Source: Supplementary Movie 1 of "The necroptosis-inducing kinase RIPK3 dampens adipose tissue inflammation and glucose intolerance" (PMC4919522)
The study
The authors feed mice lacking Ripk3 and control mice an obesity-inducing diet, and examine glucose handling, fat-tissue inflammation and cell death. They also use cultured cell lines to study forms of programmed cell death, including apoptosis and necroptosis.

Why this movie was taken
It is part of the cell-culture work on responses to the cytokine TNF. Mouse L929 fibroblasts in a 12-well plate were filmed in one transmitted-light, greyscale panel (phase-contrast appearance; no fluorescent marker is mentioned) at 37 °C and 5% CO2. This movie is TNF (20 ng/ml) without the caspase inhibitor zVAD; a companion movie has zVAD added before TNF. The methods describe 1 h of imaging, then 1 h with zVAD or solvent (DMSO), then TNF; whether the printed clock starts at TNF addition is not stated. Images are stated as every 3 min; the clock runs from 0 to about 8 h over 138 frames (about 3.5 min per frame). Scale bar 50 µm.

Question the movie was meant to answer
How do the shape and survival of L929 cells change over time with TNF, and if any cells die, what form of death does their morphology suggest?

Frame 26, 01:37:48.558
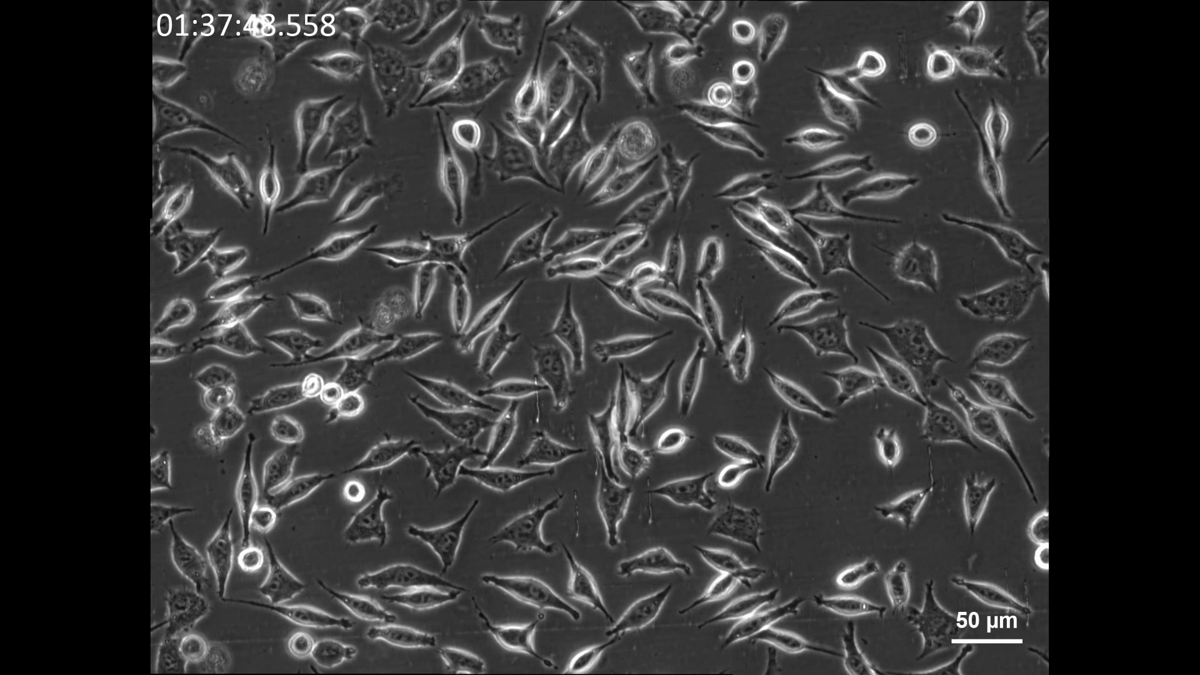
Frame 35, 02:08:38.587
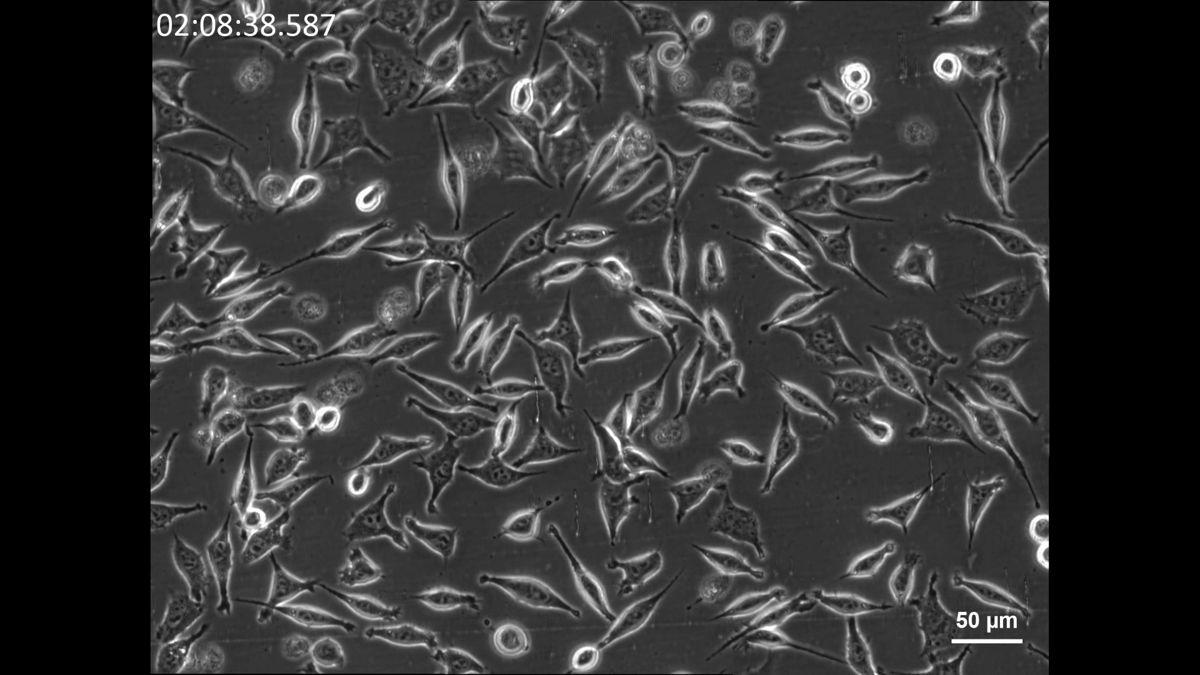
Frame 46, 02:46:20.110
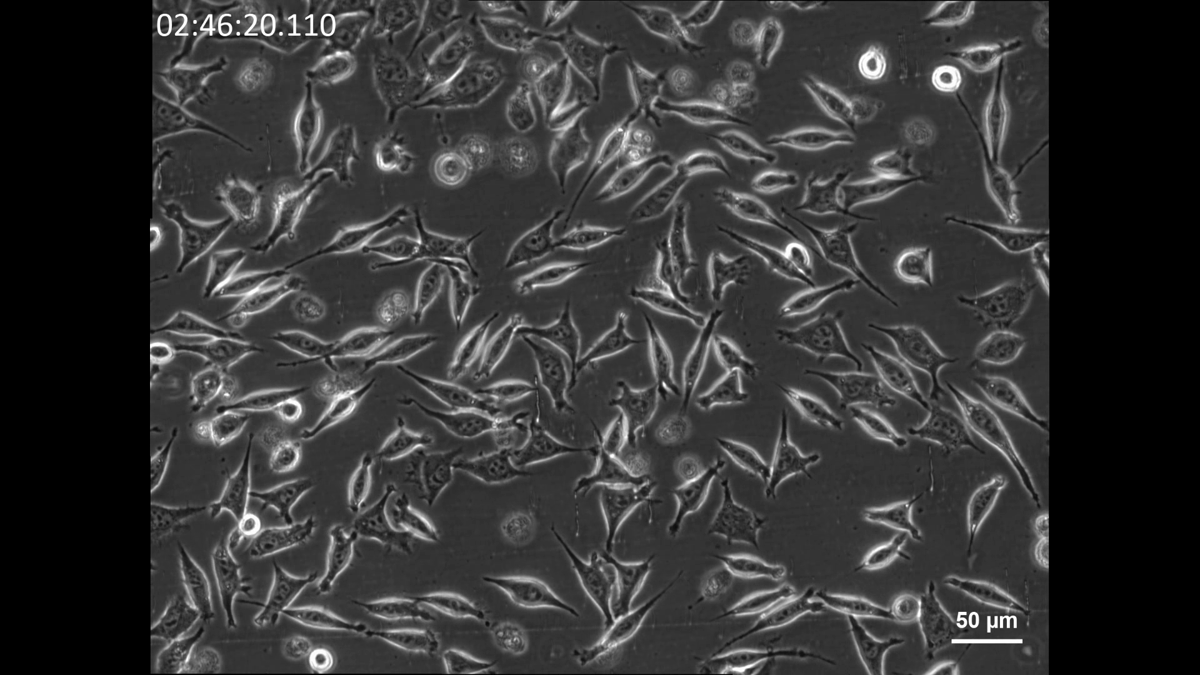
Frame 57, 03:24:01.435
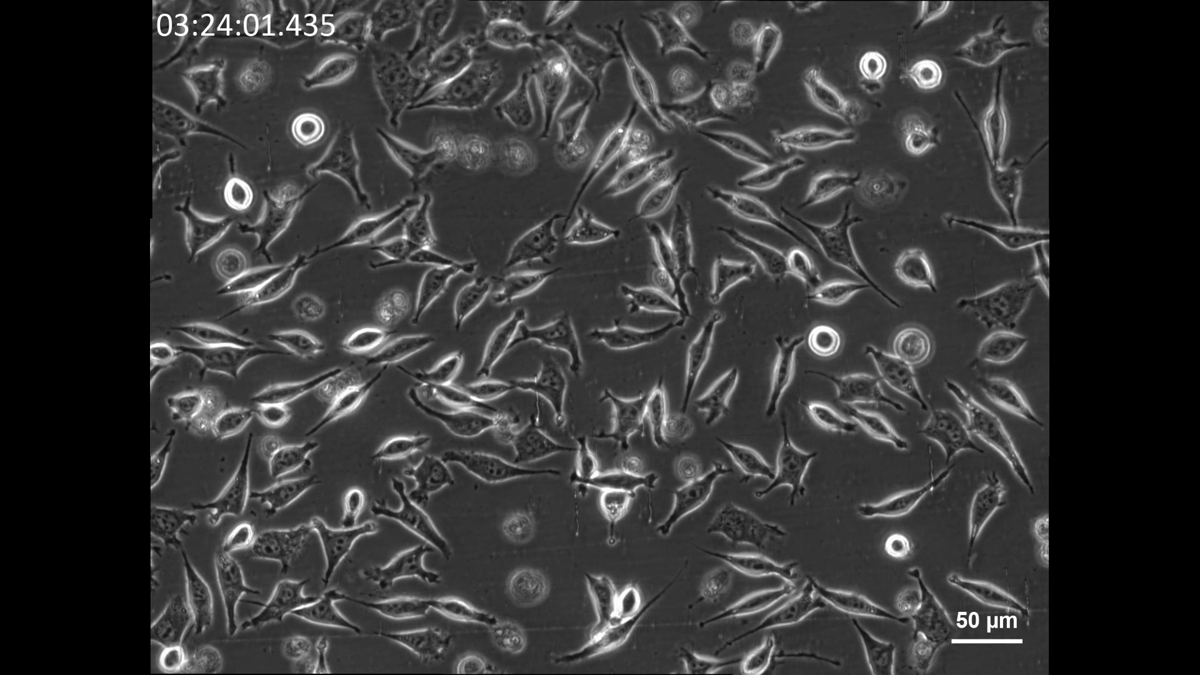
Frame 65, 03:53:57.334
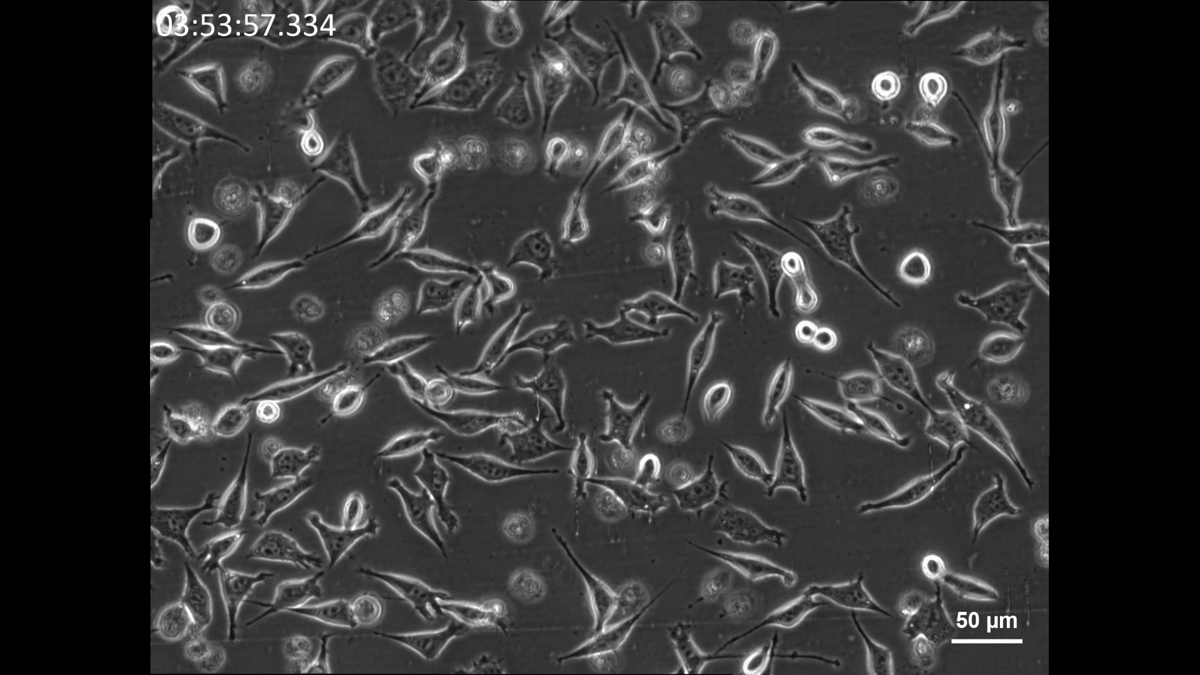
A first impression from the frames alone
Sister cells share one fate: no followed pair split into a dead and a living daughter. Seen (notes): of nine divisions followed to an outcome, six ended with both daughters lysing together or within about 7 min, and three with both surviving. In the close-up, one sister right of centre is spread and the other is a swollen ring, yet both are ghosts by 4:33, so shape did not predict the difference. Inference: at about two-thirds dead, independent fates would give all-concordant outcomes in nine pairs with a chance near 0.005, a rough estimate that ignores unequal exposure and selection of visible pairs. Minute-scale agreement points to an open cytoplasmic bridge or a closely matched death-signalling state. Sister similarity is known for other death stimuli; its tightness in a lytic death with TNF alone would be the notable part.

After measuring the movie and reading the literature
Newborn sister cells burst together, often rejoined
In two films of dying mouse fibroblasts, 11 of 12 sister pairs that had divided less than about two hours earlier burst within the same 3.4-minute frame, and 7 of the 12 first appeared to flow back into one swollen body, whereas two pairs that had divided more than four hours earlier burst 34 and 100 minutes apart.

What could not be tested comes first: there is no dye, membrane or midbody marker and no untreated movie, scoring was not blind, and touching non-sisters were not sampled systematically. The cause offered here is therefore inference.

The first reader proposed that sisters share one fate. Searching for divisions and following them frame by frame gave twelve informative pairs in Movie 1: nine died in both daughters, three survived in both, and none of twelve ended split. The headline stands. The timing claim does not stand as written.

Time since division appears to matter. Of seven pairs that ruptured within 31 frames of dividing, six did so in the same frame and one 2 frames apart, including three in which one daughter was spread and the other a ring. Two pairs that divided early died about 34 and 100 min apart, more than four hours after division, though their tracks are less certain. Random ruptures differ by a median of 34 frames; five close non-sister pairs differ by 34-75, a control limited by duplicate removal. Against this, one touching trio with an apparent non-sister lysed in step, and a neighbour of pair F died only 6-8 frames before it.

Several pairs also seem to rejoin. In H the septum disappears, the waist widens from 22 to 35 px and one round ring replaces two, then bursts. Coalescence was seen in three of seven recent pairs here and four of five in the zVAD movie, where all five burst in one frame. Three are well measured; in the rest it is visual, one kept a septum, and some ghosts look partly two-bodied. The size of the merged ball is within the single-cell range, so it proves nothing. An older zVAD pair died 2 frames apart without fusing, and deaths there are dense.

My reading is that the bridge between the newborn sisters is not yet cut, so swelling or its trigger is shared and can reverse an unfinished division. A matched inherited state, the explanation offered for correlated TRAIL deaths, probably contributes and could explain the pairs that did not merge. Survival of both sisters in three pairs needs no bridge.

The source paper uses the movies only for necroptotic morphology; its L929 supplementary page has stills and viability bars. Synchronous death through shared cytoplasm is reported in Drosophila germline cysts (abstract). What remains new is the apparent rejoining of somatic sisters before lytic rupture.

Decisive test: photoactivate a dye in one daughter at intervals after division and ask whether same-frame rupture ends when dye exchange ends.

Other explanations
(1) Matched inherited death-signalling state, no bridge. For: newborn sisters have highly correlated death times under TRAIL (PMC4461398); the older Movie 2 pair was unfused and 2 frames apart. Against: 11 of 12 in the same frame and 7 of 12 apparently merging. About 0.2 as sole cause; probably contributes.
(2) Contact or bystander killing. For: the trio at (730,95), the F neighbour, and Movie 2 neighbours 3-6 frames apart. Against: five Movie 1 pairs within 45 px differ by 34-75 frames, and two touching doublets of no shown kinship by about 50 and >57. About 0.08.
(3) Optical overlap instead of fusion. For: A, E and Movie 2 pair 3 touch or overlie other cells, and some ghosts look two-bodied. Against: the widening waist to one round halo in H and Movie 2 pairs 4, 5. About 0.2 for those three, higher for A, E and Movie 2 pairs 3, 7.
(4) Selection of visible pairs. Re-detection added C and D, which broke the reader's timing claim; dim divisions could still be missed.
(5) Failed cytokinesis or mitotic death unrelated to TNF. Not testable without an untreated movie; I, K, L separated normally in the same field. About 0.05.

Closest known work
Nearest opened: PMC4461398 (passage): TRAIL death time is highly correlated in newly born sisters and decorrelates within 1-2 divisions. Same: sister agreement lost with age. Differs: apoptosis; no bridge or merging in the passage read. PMC6303304 (opened at 'sister'): time-to-death strongly correlated in sister leukaemia cells under vincristine; no coalescence in the passages read.
Abstract only: PMC5577909, Drosophila spermatogonia joined in a cyst die synchronously through connectivity: same principle, but permanent germline bridges and DNA damage. PMC8843819, delayed cytoplasmic separation in the two-cell mouse embryo; no death. PMC4284674, PMC7680848, PMC9730121, abscission. PMC5085711, TNF alone causes L929 necroptosis.
Left as new: apparent coalescence of recent somatic sisters before lytic rupture. Nine searches of titles and abstracts make absence weak evidence.

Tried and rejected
Automatic ghost listing by stationarity gave mostly live cells. A second version needed hand checking and duplicate merging; its first table, 8 of 14 close pairs within 2 frames, was judged by eye to be single ghosts counted twice. Outline segmentation failed for E and A, which touch neighbours, so merging there is visual only. The doublet at (795,285), one dead at f82 and one alive at f138, looked like a split sister pair, but back-tracking to f1 showed separate cells of unknown kinship. Doublets at (866,82) and (730,95) were not accepted as divisions. The large ring beside pair B was first mistaken for a daughter.

